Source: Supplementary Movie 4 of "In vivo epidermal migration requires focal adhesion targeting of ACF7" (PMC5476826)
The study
The authors study ACF7, a large protein that can bind both microtubules and F-actin, in mouse skin keratinocytes. They ask how its activity is regulated and what this means for focal adhesions and cell migration, in culture and in grafted skin.

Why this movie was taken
It is one of a pair comparing ACF7 knockout keratinocytes that stably re-express either normal ACF7 (the companion movie) or a point mutant. This movie shows the mutant, ACF7-Y259F, in which tyrosine 259 is replaced by phenylalanine, which cannot be phosphorylated. Green: GFP-EB1, microtubule plus ends. Blue: CFP-LifeAct, F-actin. Red: tagRFP-Zyxin, focal adhesions (the main text calls it DsRed-Zyxin). Single panel, spinning-disc confocal, one frame every 1.5 s; the printed clock runs from 00:00 to 00:43 s. No scale bar is visible in the frames shown.

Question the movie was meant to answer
In cells with this mutant, how do growing microtubule plus ends move relative to F-actin filaments and focal adhesions?

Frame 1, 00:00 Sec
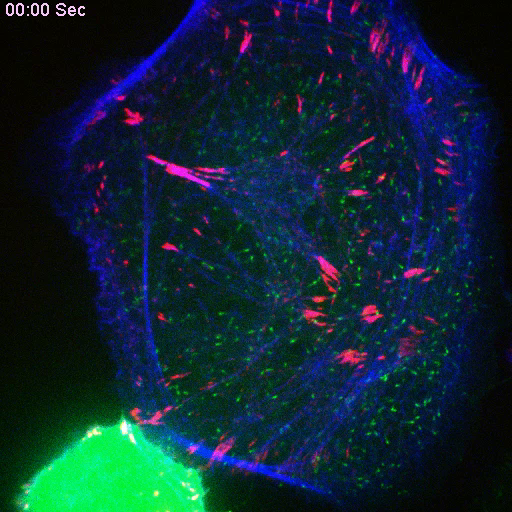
This is a spread epidermal keratinocyte in which three linked systems can be followed together: growing microtubules, the actin network and the adhesions that anchor actin to the substrate. EB1 binds the newly polymerised tip of a microtubule, so each short GFP-EB1 dash marks an end that was growing recently, not the whole microtubule. In other migrating cells, microtubules guided along actin cables reach focal adhesions and promote their disassembly; ACF7, which binds both polymers, is a strong candidate for the guide. Y259 lies in its N-terminal actin-binding region, so the Y259F mutant tests whether phosphorylation there is needed to couple growing ends to actin.

At the start, the cell has many growing ends, with comets scattered through the interior and dense in the broad peripheral zone. LifeAct shows thick actin bundles along the concave edges, as expected for contractile cables under tension, and finer stress fibres crossing the cell. Zyxin marks many elongated adhesions, some large and well inside the margin, suggesting mature, force-bearing contacts. Some comets lie near fibres or adhesions, but many point in varied directions with no obvious partner. One frame cannot show whether ends follow actin. The neighbour has too much GFP-EB1 signal to resolve comets.

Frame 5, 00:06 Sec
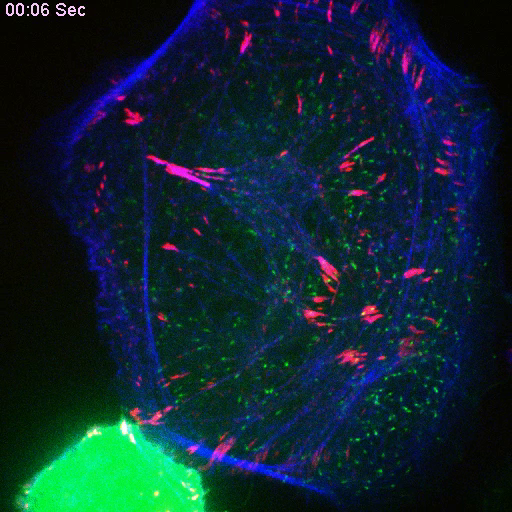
The microtubule array is turning over its growth sites within seconds, while the actin and adhesion scaffold beneath it holds still. Almost every GFP-EB1 comet has shifted or been replaced over 6 s, yet comets remain similarly plentiful, so removing the phosphorylation site at Y259 has not stopped plus-end growth. EB1 exchanges rapidly at tips, so a comet can vanish because its microtubule paused, began shrinking or left the focal plane.

Some growing ends do get to adhesions. EB1 touches one edge of the compact central plaque at 0 to 1 s and overlaps its upper part from 3 to 6 s. Beside it, one EB1 spot advances step by step from near the tail end of the elongated plaque along its flank, roughly parallel to the plaque, as expected of a single end growing lengthwise. Such contacts could arise by guidance or by chance, and this projected view cannot prove binding. The plaques keep their shape, but adhesion disassembly usually takes minutes, so this says nothing yet about their turnover. In the outer zone beyond the oblique stress fibres, comets still point many ways, but thick bundles are sparse there, making it a poor test of actin guidance.

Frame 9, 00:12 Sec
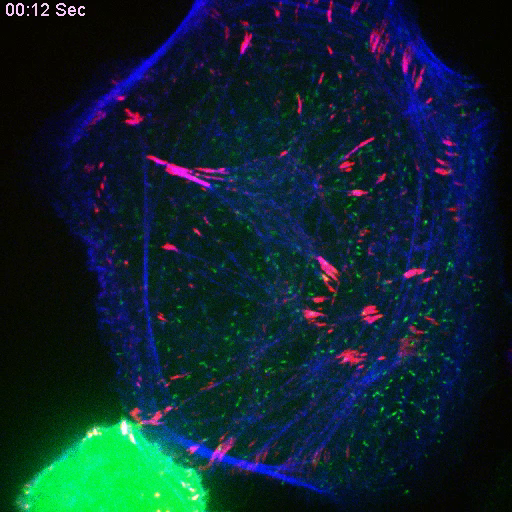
Growing microtubule ends reach the large internal adhesions but their EB1 signal there is short-lived. The compact central plaque carried EB1 spots at 6 s, kept a weaker one at 7 to 9 s and had lost it by 10 s, with only a faint spot back at its edge at 12 s. The end that advanced along the flank of the elongated plaque also loses its EB1 by 10 s, and fresh overlap appears on that plaque by 12 s. Zyxin in both plaques stays essentially unchanged, so the ends are visiting a stable adhesion. In other migrating cells, microtubules often pause or switch to shrinkage at focal adhesions, which would strip EB1 from the tip; these ends could equally have grown past or left the focal plane.

Actin bundles again barely move while comets are replaced around them. Between the oblique stress fibres, several EB1 dashes lie at an angle to the nearest bundle, and no long run along a fibre stands out there. That would fit weakened guidance by ACF7-Y259F, but only longer tracks and the normal-ACF7 cells can test it.

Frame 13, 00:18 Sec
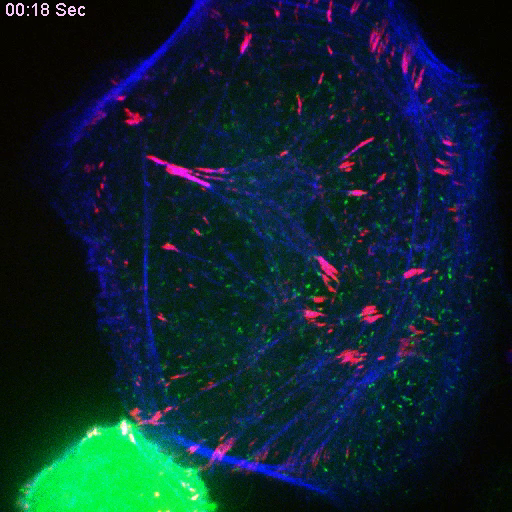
Growing microtubule ends keep making brief contacts with adhesions without any visible effect on them. The EB1 overlap on the side of the elongated central plaque, present at 12 s, is still there at 13 s and has largely faded by 16 to 18 s. A small adhesion beside the diffuse zyxin patch carries a bright EB1 spot at 15 s that has gone by 16 s, while the compact central plaque stays nearly free of EB1. Ends therefore still reach adhesions in the Y259F cell, but these contacts last only about one to three frames. Passing growth and loss of growth at the adhesion would look the same here, since EB1 disappears from a tip that stops growing.

Zyxin plaques and stress fibres keep their positions, so comet turnover is not caused by the scaffold moving. Beyond the oblique stress fibres, comets still point in mixed directions, and I can follow none along a bundle. Weak coupling to actin remains plausible, but 1.5 s sampling in such a crowded field makes identities uncertain.

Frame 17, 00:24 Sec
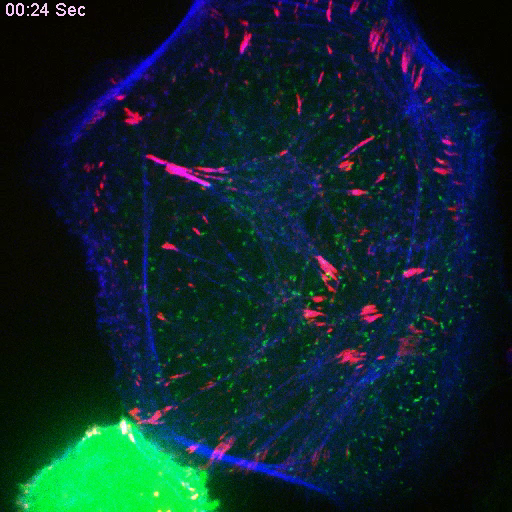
Growing microtubule ends return to the elongated central adhesion, so its loss of EB1 by 18 s was only a gap between visits. Comets crowd the space between this plaque and its smaller neighbours, and from about 21 s to 24 s EB1 spots overlap the plaque's body and edge. Because EB1 needs a growing tip, the overlap implies ends still polymerising there, probably several arriving in turn, though I cannot assign each spot to one microtubule. The compact plaque nearby remains almost free of EB1, so visits are uneven. That may reflect local microtubule density rather than selective targeting.

Zyxin does not measurably change at the visited plaque, as expected over 6 s. By 24 s a few EB1 spots lie over the thick oblique actin bundle, but they form no continuous track along it; crossing is as likely as guidance. The Y259F cell therefore allows repeated adhesion encounters, while actin-guided growth remains undemonstrated.

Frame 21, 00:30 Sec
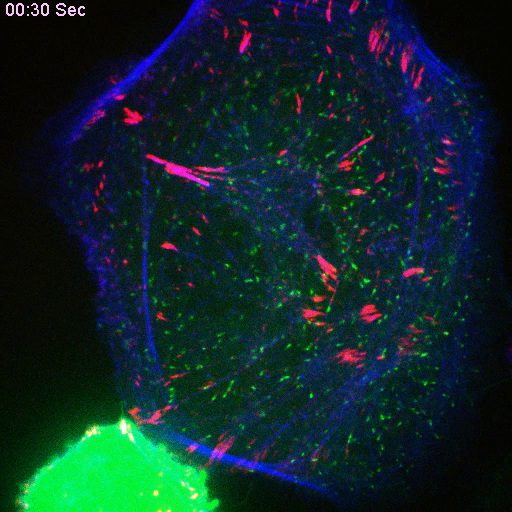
Growing microtubule ends now run along adhesions and actin, so the contacts in this Y259F cell are not only brief crossings. Below the elongated central plaque, one EB1 spot moves along its thin zyxin tail from 27 to 28 s and lies just past the tip at 30 s, as expected of an end growing out beyond the adhesion. At a slender adhesion toward the bright neighbour, aligned with a fine stress fibre, EB1 is at the inner end at 25 s and has reached the outer part by 30 s. That ordered advance fits one end growing lengthwise through the adhesion, although dimming at 27 s leaves two ends in turn possible.

Along the outer border of the thick oblique bundle, another EB1 spot advances parallel to the bundle from about 24 to 30 s. Residual coupling by the mutant, another linker or simply growth confined beside a bundle could all produce this. Other ends do not conform: beside the slender adhesion, several elongated comets at 30 s point more steeply than its fibre. The compact central plaque still attracts little EB1, and the adhesions and thick bundles stay in place. Comets look brighter across the interior, probably from a slight focus change, so I would not infer increased polymerisation.

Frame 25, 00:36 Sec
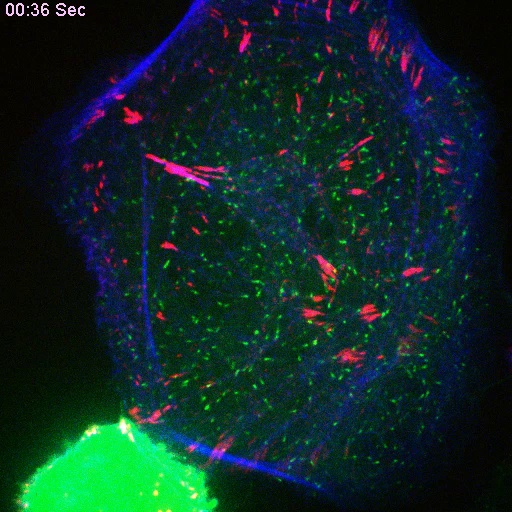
Growing microtubule ends keep contacting the central adhesions, and one contact ends as a stall. At the slender adhesion toward the bright neighbour, EB1 reaches the outer end by 31 s, stays there until about 34 s and is gone by 36 s, when a fresh spot lies midway along the adhesion. An end that grows the length of an adhesion, slows at its far end and then loses EB1 is what pausing or catastrophe there would look like.

At the tip of the thin zyxin tail, EB1 stays close to one place from 31 to 36 s. At 33 and 34 s a second spot lies just beyond the first, so several ends probably arrive in turn and pass on. A small neighbouring plaque gains EB1 overlap at 33 s and loses most of it by 34 s, while the main elongated plaque shows new overlap at 36 s. The compact plaque is being visited again, with EB1 spots along its edges from 31 to 36 s.

Between these plaques and the oblique stress fibres, a cluster of comets from about 31 to 34 s includes ends lying across the fibre direction, so growth there is not visibly constrained by the bundles. Zyxin plaques and thick bundles stay in place.

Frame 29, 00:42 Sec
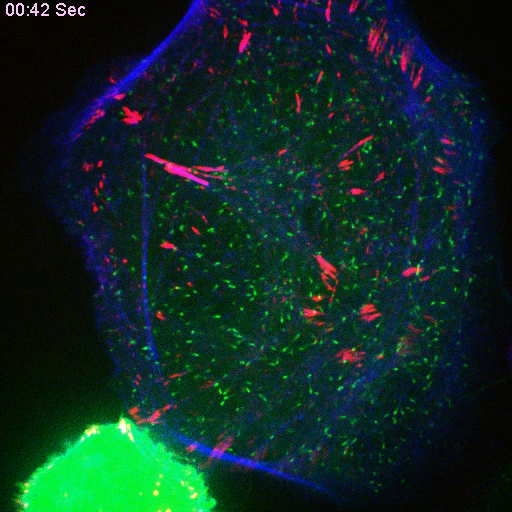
One growing microtubule end now follows actin over a long distance. Since 33 s an EB1 spot has moved steadily down a single stress fibre toward the adhesions on the contractile edge cable, and by 42 s a second spot is on the same fibre behind it. This is the behaviour expected of guided growth, so the Y259F cell has not lost it altogether. A linker other than ACF7, residual binding by the mutant or chance alignment could explain it.

Elsewhere ends keep moving between adhesions while the adhesions persist. EB1 stays at the tip of the thin zyxin tail until 39 s, is gone by 40 s and is back on the tail by 42 s. The compact plaque carries EB1 on its edges from 37 to 40 s, then little. The fan-shaped adhesion beside the oblique stress fibres has a bright central spot at 39 s that is replaced by spots nearer its edge by 40 to 42 s, and by 42 s EB1 overlaps two small plaques below the elongated one.

From 39 to 42 s several comets lie across the fine stress fibre below these plaques, so local actin does not direct every end. Adhesions on the outer side now look dimmer in zyxin while those on the opposite side do not, which a tilt in focus explains better than disassembly; 43 s is too short to judge turnover.

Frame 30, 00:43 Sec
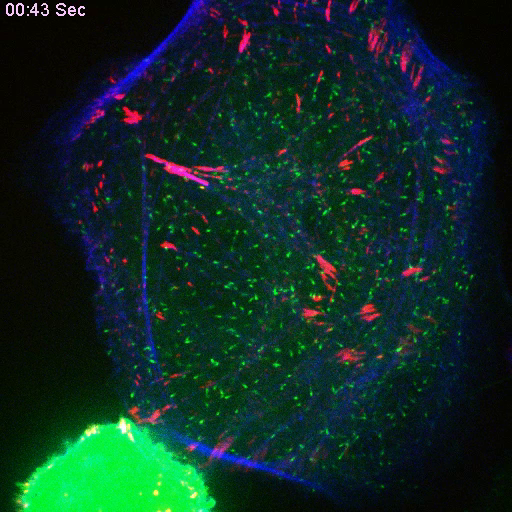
The end that has followed a stress fibre for about 10 s now lies at its base, beside the adhesions on the contractile edge cable, while a second end follows on the same fibre. It is the clearest approach along actin toward an adhesion zone in this cell, though the movie stops before any contact can be judged.

Elsewhere the EB1 pattern at adhesions changes within a single 1.5 s frame. EB1 overlap weakens on the larger of the two small plaques below the elongated central one, while EB1 spots line the upper edge of the smaller. The fan-shaped adhesion loses the spots on its upper edge but keeps one on its lower edge, and one appears beside the inner end of the long, actin-rich adhesion. Each could reflect arrival, passage or loss of growth, since one frame step cannot separate them.

Zyxin plaques and actin bundles end the movie in essentially the positions where they began, and comets between them still point in mixed directions. Y259F therefore leaves microtubule growth and encounters with adhesions intact and still allows occasional runs along actin. In other work, phosphorylation at Y259 opens ACF7's closed actin-binding domain so that it can bind F-actin (PMC8012552). Probably losing it makes guided growth less common, but how much less needs comparison with normal ACF7, and adhesion turnover needs minutes of imaging.

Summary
EB1 marks growing microtubule ends, zyxin marks adhesions under load, and actin bundles carry tension between the adhesions. ACF7 binds both polymers and could steer growing ends along actin toward adhesions; in other work, phosphorylation at Y259 opens its actin-binding domain (PMC8012552). In this ACF7-Y259F keratinocyte, microtubules kept growing throughout: comets were replaced within seconds from 00:00 to 00:43 and stayed plentiful. Adhesions and thick actin bundles barely changed position, so comet turnover took place over a stable scaffold.

Growing ends met adhesions repeatedly. EB1 touched the compact central plaque from 00:00, left it by 10 s and returned to its edges at 31–40 s. It overlapped the elongated plaque at 21–24 s and stayed near that plaque's thin tail from about 27 to 39 s, probably because several ends arrived in turn. At a slender adhesion, EB1 advanced from the inner to the outer end at 25–31 s and stayed there until 34 s. No adhesion disappeared after a contact, although disassembly usually takes minutes. Many comets crossed fibres, but from 33 to 43 s one end followed a single stress fibre toward the adhesions on the edge cable.

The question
The movie answers partly. Growing ends in the Y259F cell reach adhesions, and a few run along actin, as at 24–31 s beside the thick bundle and at 33–43 s down one stress fibre. As a population they show little guidance: of 104 growth tracks on clear fibres, 36% ran within 20° of the local actin, against 35% for the same tracks displaced nearby. In the companion cell with normal ACF7, 51% of elongated comets on clear fibres lay within 20° of actin, against 34% here, and neighbouring comets were far more parallel. That fits weaker coordination in the mutant. However, displacing the normal-ACF7 comets barely lowered their alignment, so it may reflect a shared cell axis rather than fibre-by-fibre guidance. One cell of each cannot settle the cause, and adhesion turnover cannot be judged in 43 s.

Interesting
1. Detected comets in the outer zone beyond the oblique stress fibres fall from about 43 to about 30, while those through the interior and the opposite side rise by roughly a third. Growth could have shifted inward, but zyxin fades by about a quarter to a third on the outer side and brightens on the opposite side, so a tilt in focus is likelier (low confidence in a biological shift). LifeAct also fades by about 30%, probably partly by bleaching. Z-stacks with a focus lock would test it.

2. The compact central plaque receives little EB1 from 10 to about 30 s, while its elongated neighbour is visited repeatedly; EB1 then returns to its edges. Adhesions may differ in age, load or capture proteins, but the return suggests that local microtubule density or focus matters too. I am fairly sure of the difference and unsure of the cause. Labelling whole microtubules and capture proteins such as KANK or CLASP, with a tension sensor, would help.

3. The neighbour with very high GFP-EB1 extends a finger-like projection by 00:18–00:24 and has a more irregular edge later. Its edge is probably protruding, though glare makes the extent uncertain. Membrane and actin imaging in cells sorted by EB1 level would test whether EB1 dose matters.

